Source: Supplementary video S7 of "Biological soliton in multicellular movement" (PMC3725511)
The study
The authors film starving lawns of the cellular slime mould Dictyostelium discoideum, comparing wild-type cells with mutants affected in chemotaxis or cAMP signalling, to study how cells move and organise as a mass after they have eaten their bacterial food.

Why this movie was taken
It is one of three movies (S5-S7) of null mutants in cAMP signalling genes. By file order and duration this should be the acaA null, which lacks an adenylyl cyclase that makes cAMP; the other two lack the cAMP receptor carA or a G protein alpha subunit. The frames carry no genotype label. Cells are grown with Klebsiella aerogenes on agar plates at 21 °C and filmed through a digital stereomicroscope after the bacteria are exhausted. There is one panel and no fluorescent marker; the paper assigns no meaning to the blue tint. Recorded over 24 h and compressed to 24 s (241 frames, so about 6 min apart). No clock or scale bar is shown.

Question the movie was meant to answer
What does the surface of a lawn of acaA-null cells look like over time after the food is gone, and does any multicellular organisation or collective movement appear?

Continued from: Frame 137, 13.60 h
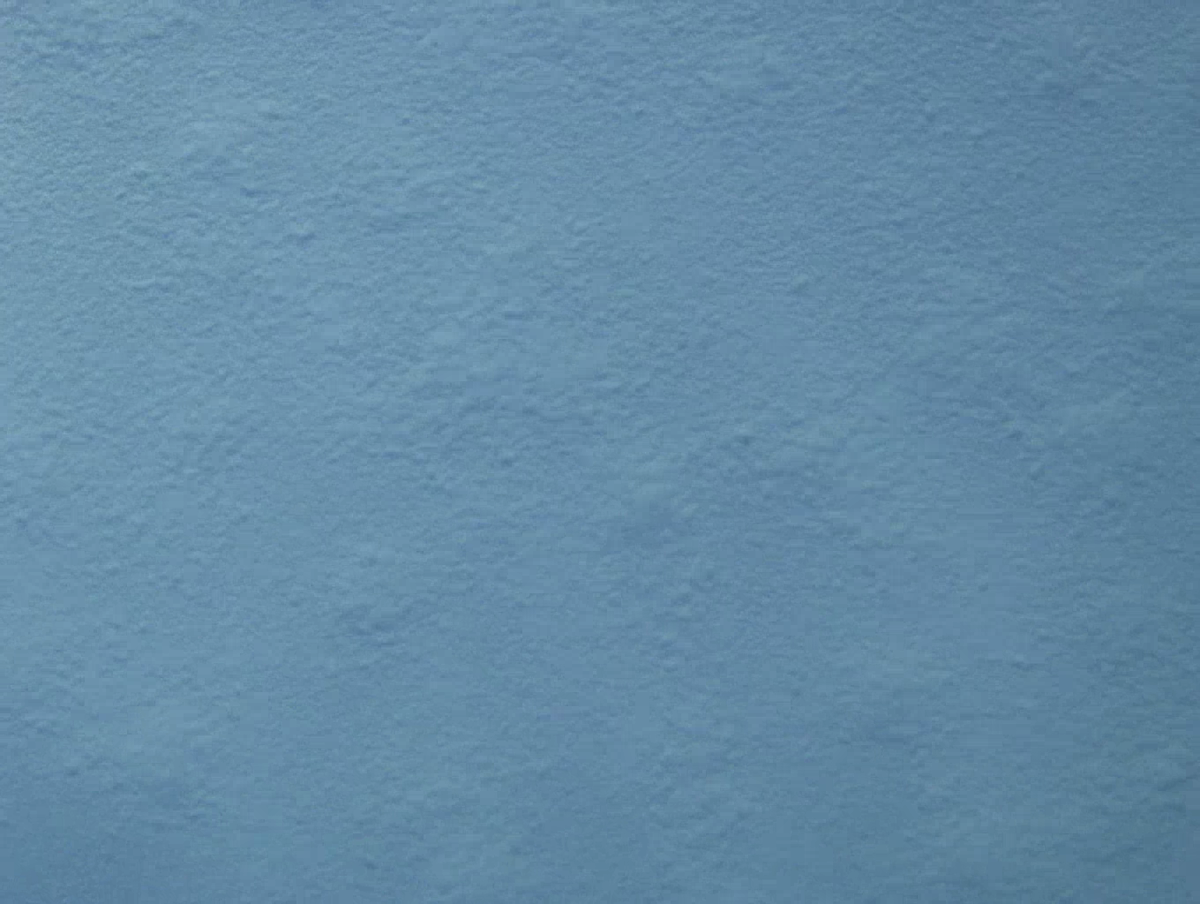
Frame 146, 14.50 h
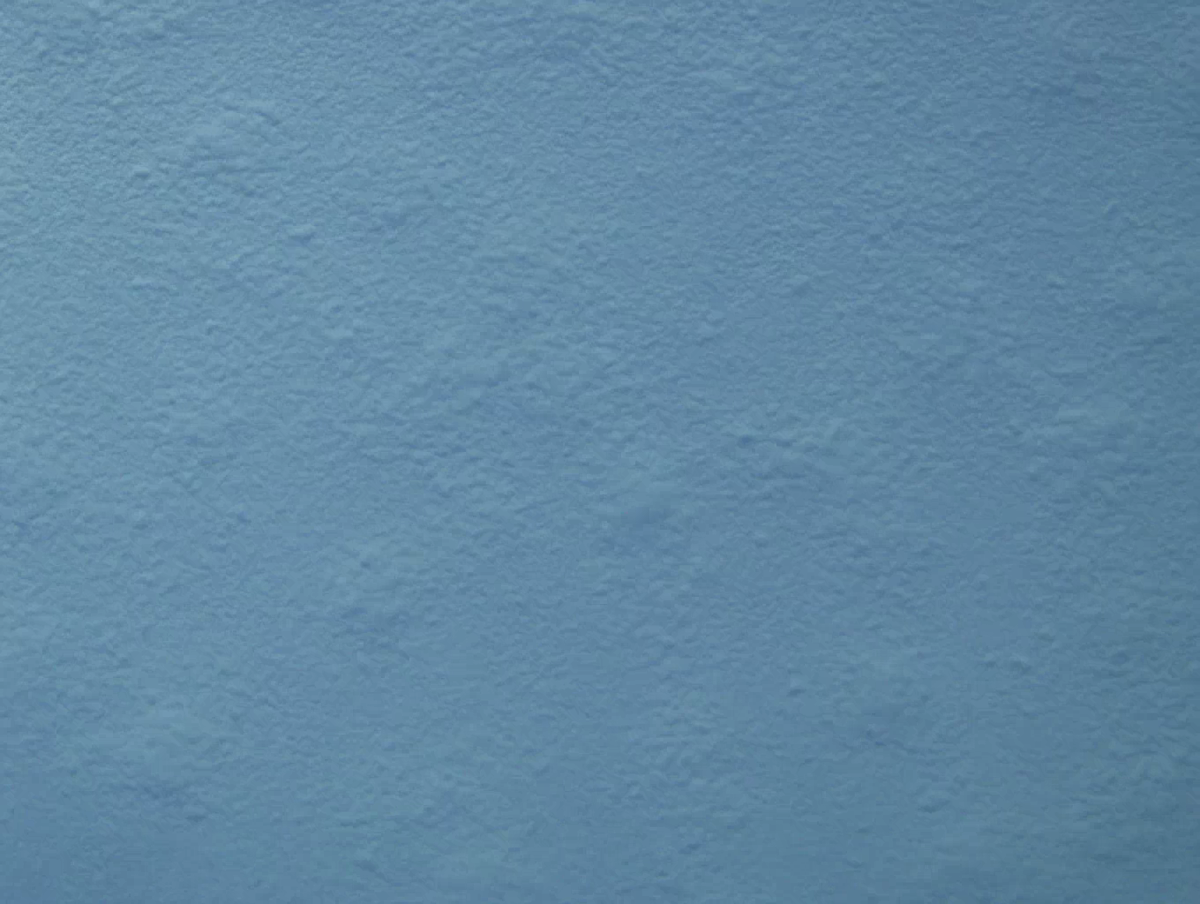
The starving amoebae still have not aggregated by 14.5 h. The sheet stays continuous, its broad relief keeps its place, and no streams or bare territories open, so cells are not moving in bulk toward any centre.

The small bump beside the upper-left swell stands out slightly more than at 13.6 h, but neither it nor the bump right of the central swell spreads or shifts, so neither is recruiting neighbours. Pebbling returns to the smoothed right side and looks crispest at 14.4 h, when the video refreshes, without an advancing front, so it gives no sign of a coordinated cell response.

In other work, Dictyostelium has two further adenylyl cyclases, ACG and AcrA, which act mainly later in development and do not normally replace adenylyl cyclase A during aggregation. If this is the acaA null, any cAMP they make is evidently not gathering these cells.

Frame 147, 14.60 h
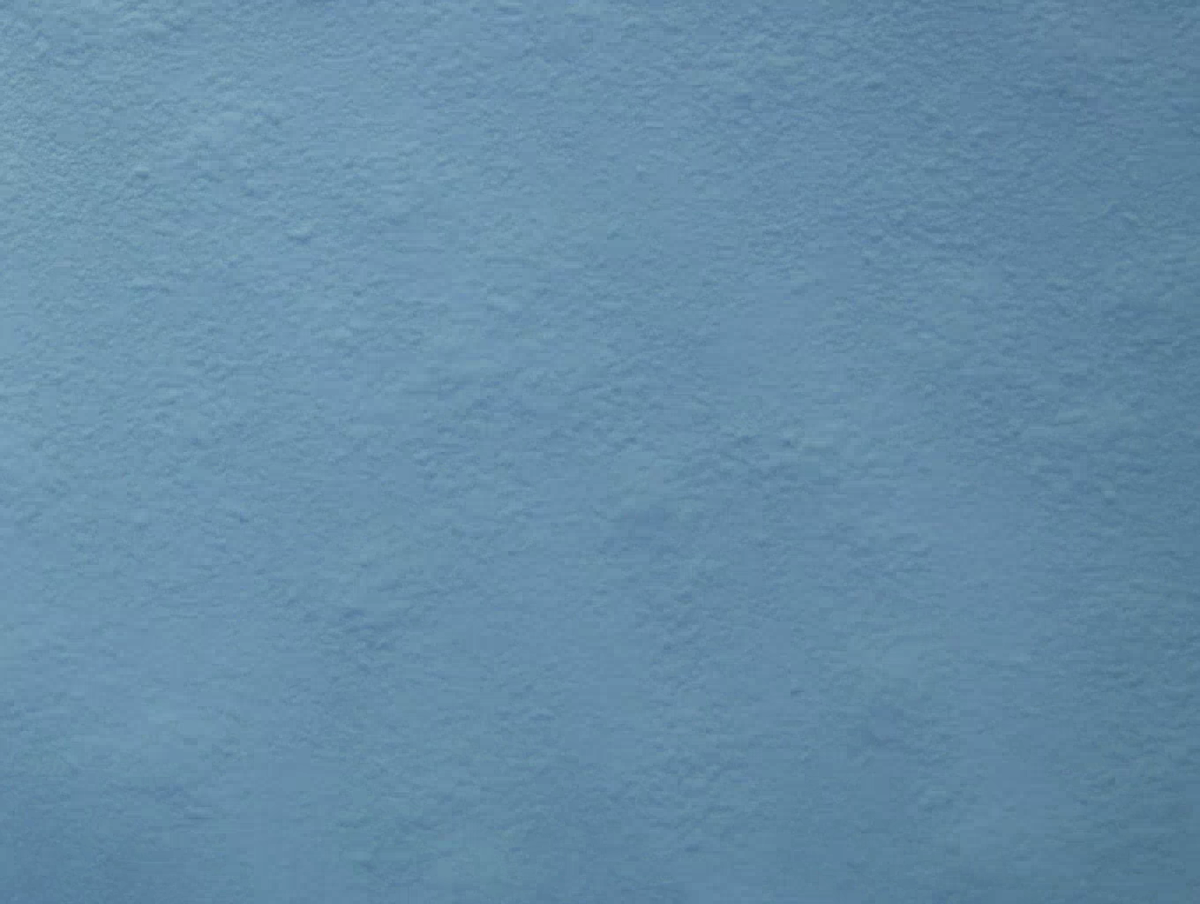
The starving amoebae did not visibly reorganise over these six minutes. The sheet stays unbroken, and the small bumps beside the upper-left swell and just right of the central swell remain in place without growing, so neither is recruiting neighbours.

Fine pebbling fades in patches across the right half of the lawn, much as it did at 13.6 h before returning. If cells were rounding up and elongating together in response to cAMP, as in wild-type dark-field waves, the change should form a band that moves on. Here the smooth patches are irregular, and the whole lawn brightens by about 4% at the same time, so a brief optical haze, worsened by compression, explains it better. Surface cells are probably still crawling and exchanging neighbours, but this step cannot show it.

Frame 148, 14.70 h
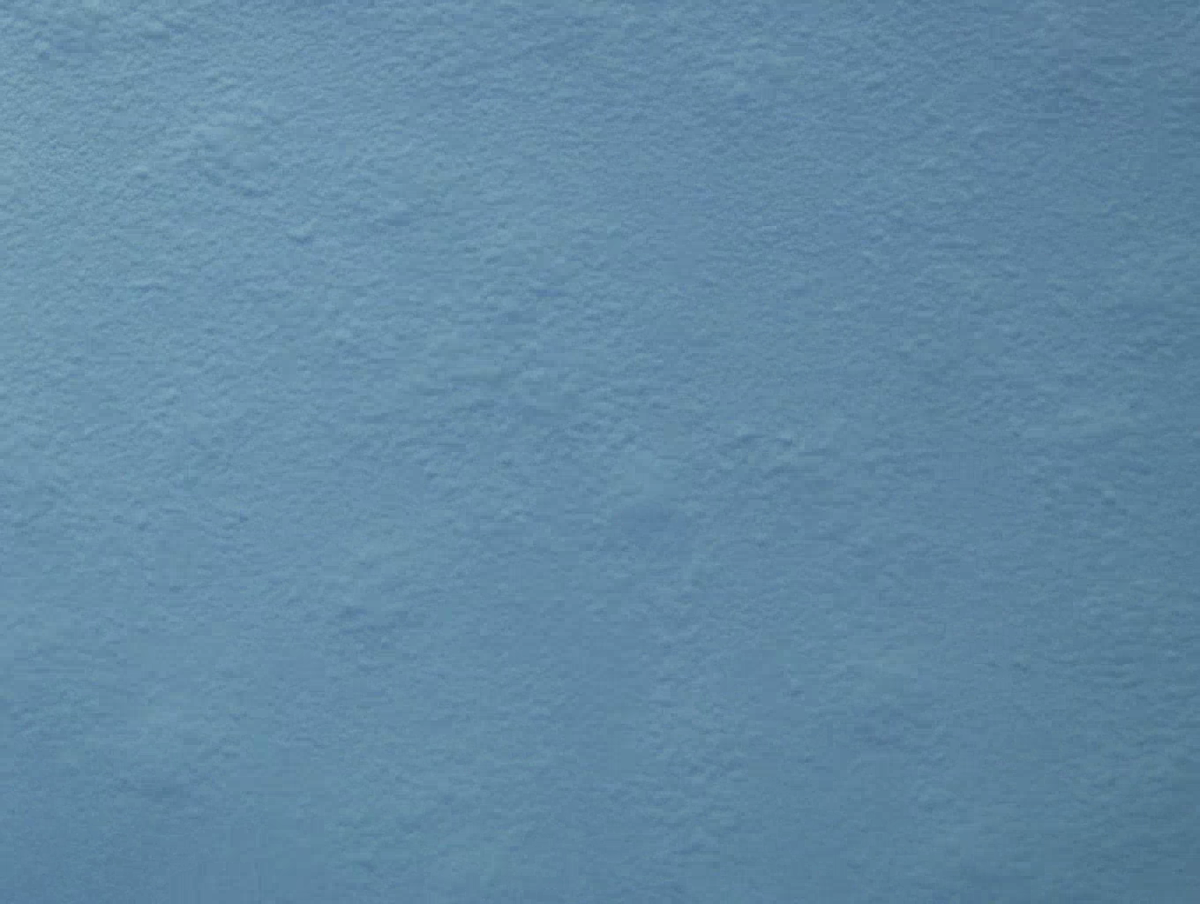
The starving amoebae did not visibly reorganise in these six minutes. Their sheet stays unbroken, and the small bumps beside the upper-left swell and right of the central swell hold their places without growing, so neither is drawing in neighbours.

Fine pebbling returns across much of the right side as the lawn dims back. It reappears over a broad area at once, with no band moving through the cells, which supports the earlier reading that the smoothing at 14.6 h was optical rather than a shared change in cell shape. The cells are probably still crawling locally, but the restored relief cannot be matched cell by cell to the earlier pattern. Continued lack of accumulation remains the firmer sign that no effective cAMP relay is gathering them.

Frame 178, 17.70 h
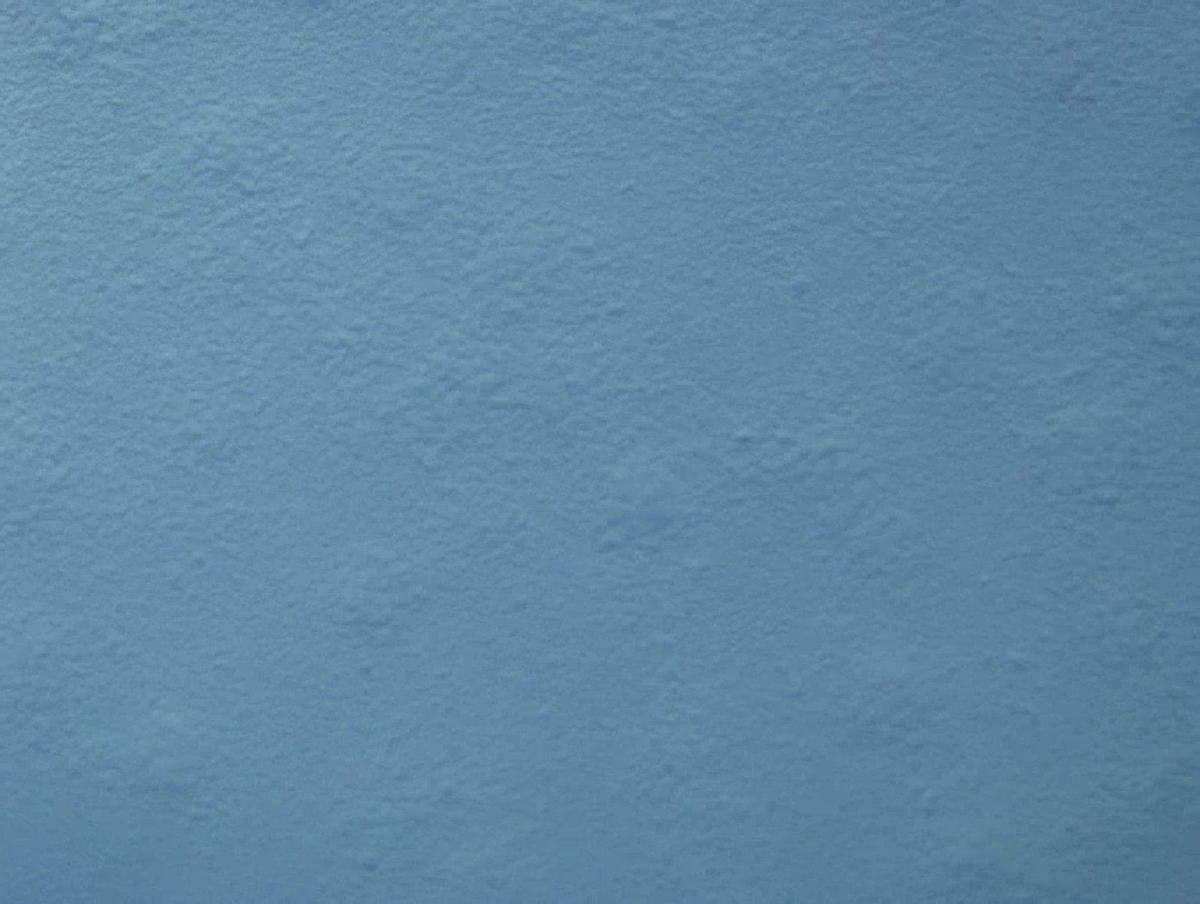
The starving amoebae remain an unaggregated sheet at 17.7 h. Its broad swells hold their places and lose about a tenth of their shading, and no streams or bare territories open, so three more hours have brought no net movement toward any centre. The wild-type lawn filmed in the same way is already building fruiting bodies by about 16 h.

The small structures change locally. The bump beside the upper-left swell loses nearly half its contrast between 16.6 and 17.0 h and becomes a narrow, oblique ridge at the same spot, as if some of its cells had spread or a fold had relaxed. Another bump to its lower right and one near the right edge become clearer around 17 to 17.5 h, while the bump right of the central swell persists. None spreads sideways, so none is recruiting neighbours.

Fine pebbling is still rearranged with no shared drift, so the surface cells are probably still moving locally. In other work, starved Dictyostelium cells survive partly by recycling their own contents through autophagy (PMC7290328), which could sustain them here without any aggregation.

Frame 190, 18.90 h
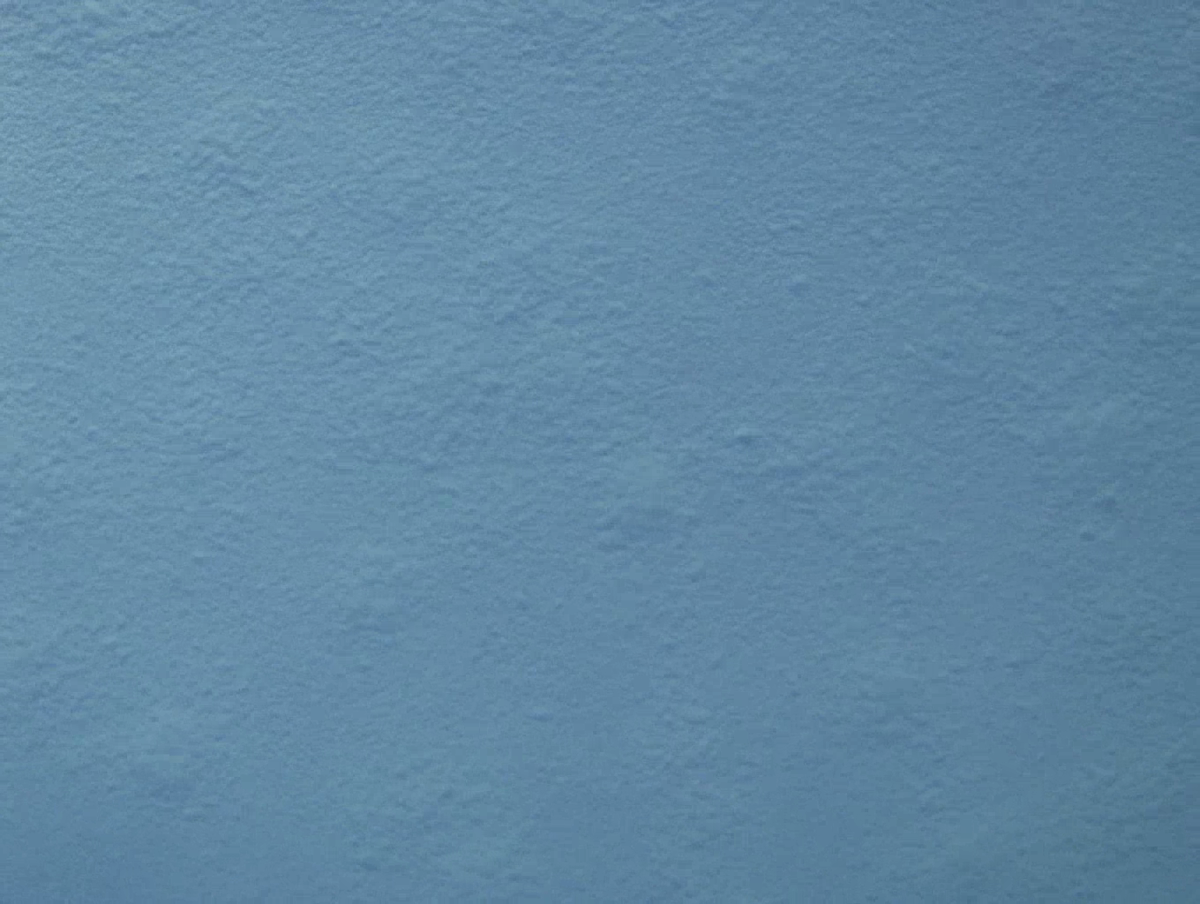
The starving amoebae remain an unaggregated sheet at 18.9 h. The bump beside the upper-left swell is low but still there, holding its spot above the surrounding pebbling, so whatever keeps it in place has not been lost; a small clump of cells or a fold would look alike.

Another bump to its lower right sharpens until about 18.7 h and then weakens, while the one near the right edge stays clear and the one right of the central swell gains a little contrast. These small rises and falls happen at fixed sites and without any spread, so surface cells may be making and losing local contacts, without the relayed cAMP that would turn a chance gathering into a growing aggregate. The broad swells continue to level slowly. No streams, cleared territories or shared drift appear.

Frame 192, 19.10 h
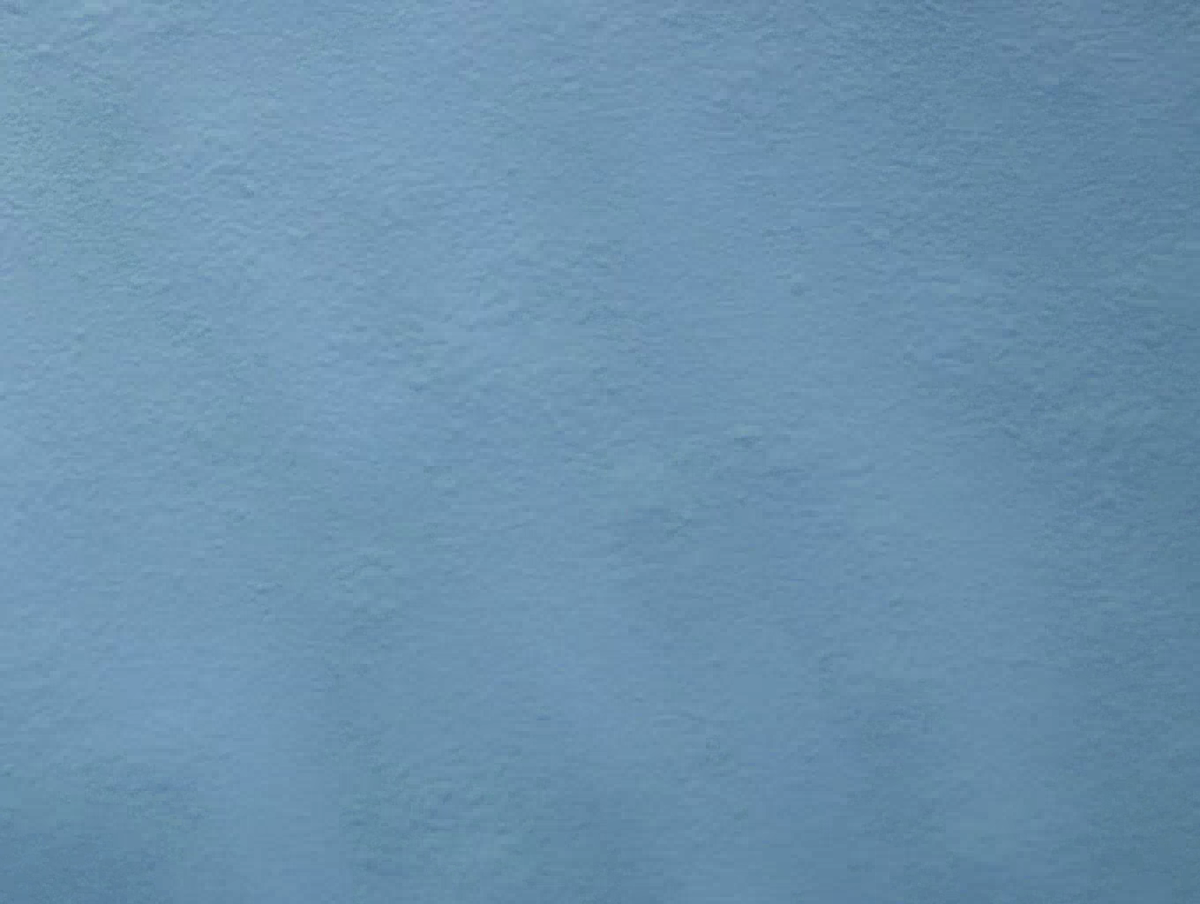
The starving amoebae did not visibly reorganise over these 12 minutes. Their sheet stays continuous and its broad relief holds through 19.0 h, including the upper-left wrinkles and the small bumps near the right edge, so cells are not gathering anywhere.

At 19.1 h, pale, hazy patches soften the pebbling across much of the lawn, and the whole field brightens by about 7%. They appear within one frame as irregular, vertically smeared areas without a travelling edge, and similar haze crosses this paper's movies of other strains, including the wild type, so condensation or a lighting change is likelier than cells changing shape together in a cAMP wave. The right-edge bumps become indistinct in the same frame, which therefore cannot show that any clump of cells dispersed. The bump right of the central swell remains faintly in place.

In other work, acaA-null cells can still climb a cAMP gradient supplied from outside, but polarise poorly and may move little on their own (PMC3316131). If this is that strain, its cells probably lack a shared signal to follow, and weak motility may add to the block.

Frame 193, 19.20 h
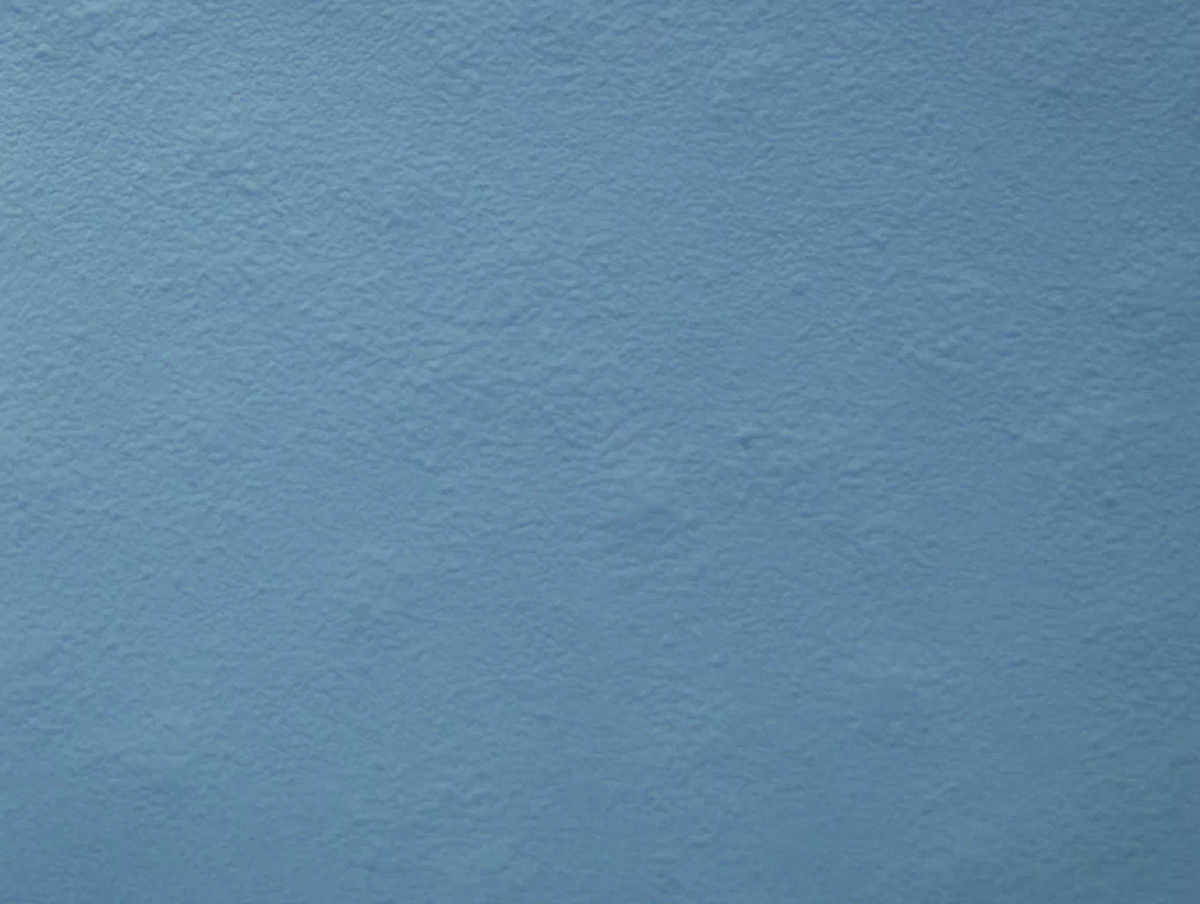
The starving amoebae did not visibly reorganise over these six minutes. The haze of 19.1 h is gone and fine pebbling is back across the whole lawn at once, with no front moving through the cells, which supports a brief optical or compression effect rather than a shared change in cell shape.

The bump right of the central feature is sharp again in the same place and no larger, and a small bump near the right edge can be picked out once more, so the hazy frame probably hid these structures rather than showing clumps dispersing. Neither has drawn in neighbours. The restored pebbles and short wrinkles cover the sheet fairly evenly, as expected if cells jostle locally without a common direction, although they cannot be matched one by one across the blurred frame. Without relayed cAMP to amplify chance differences in crowding, the cells probably stay spread out.

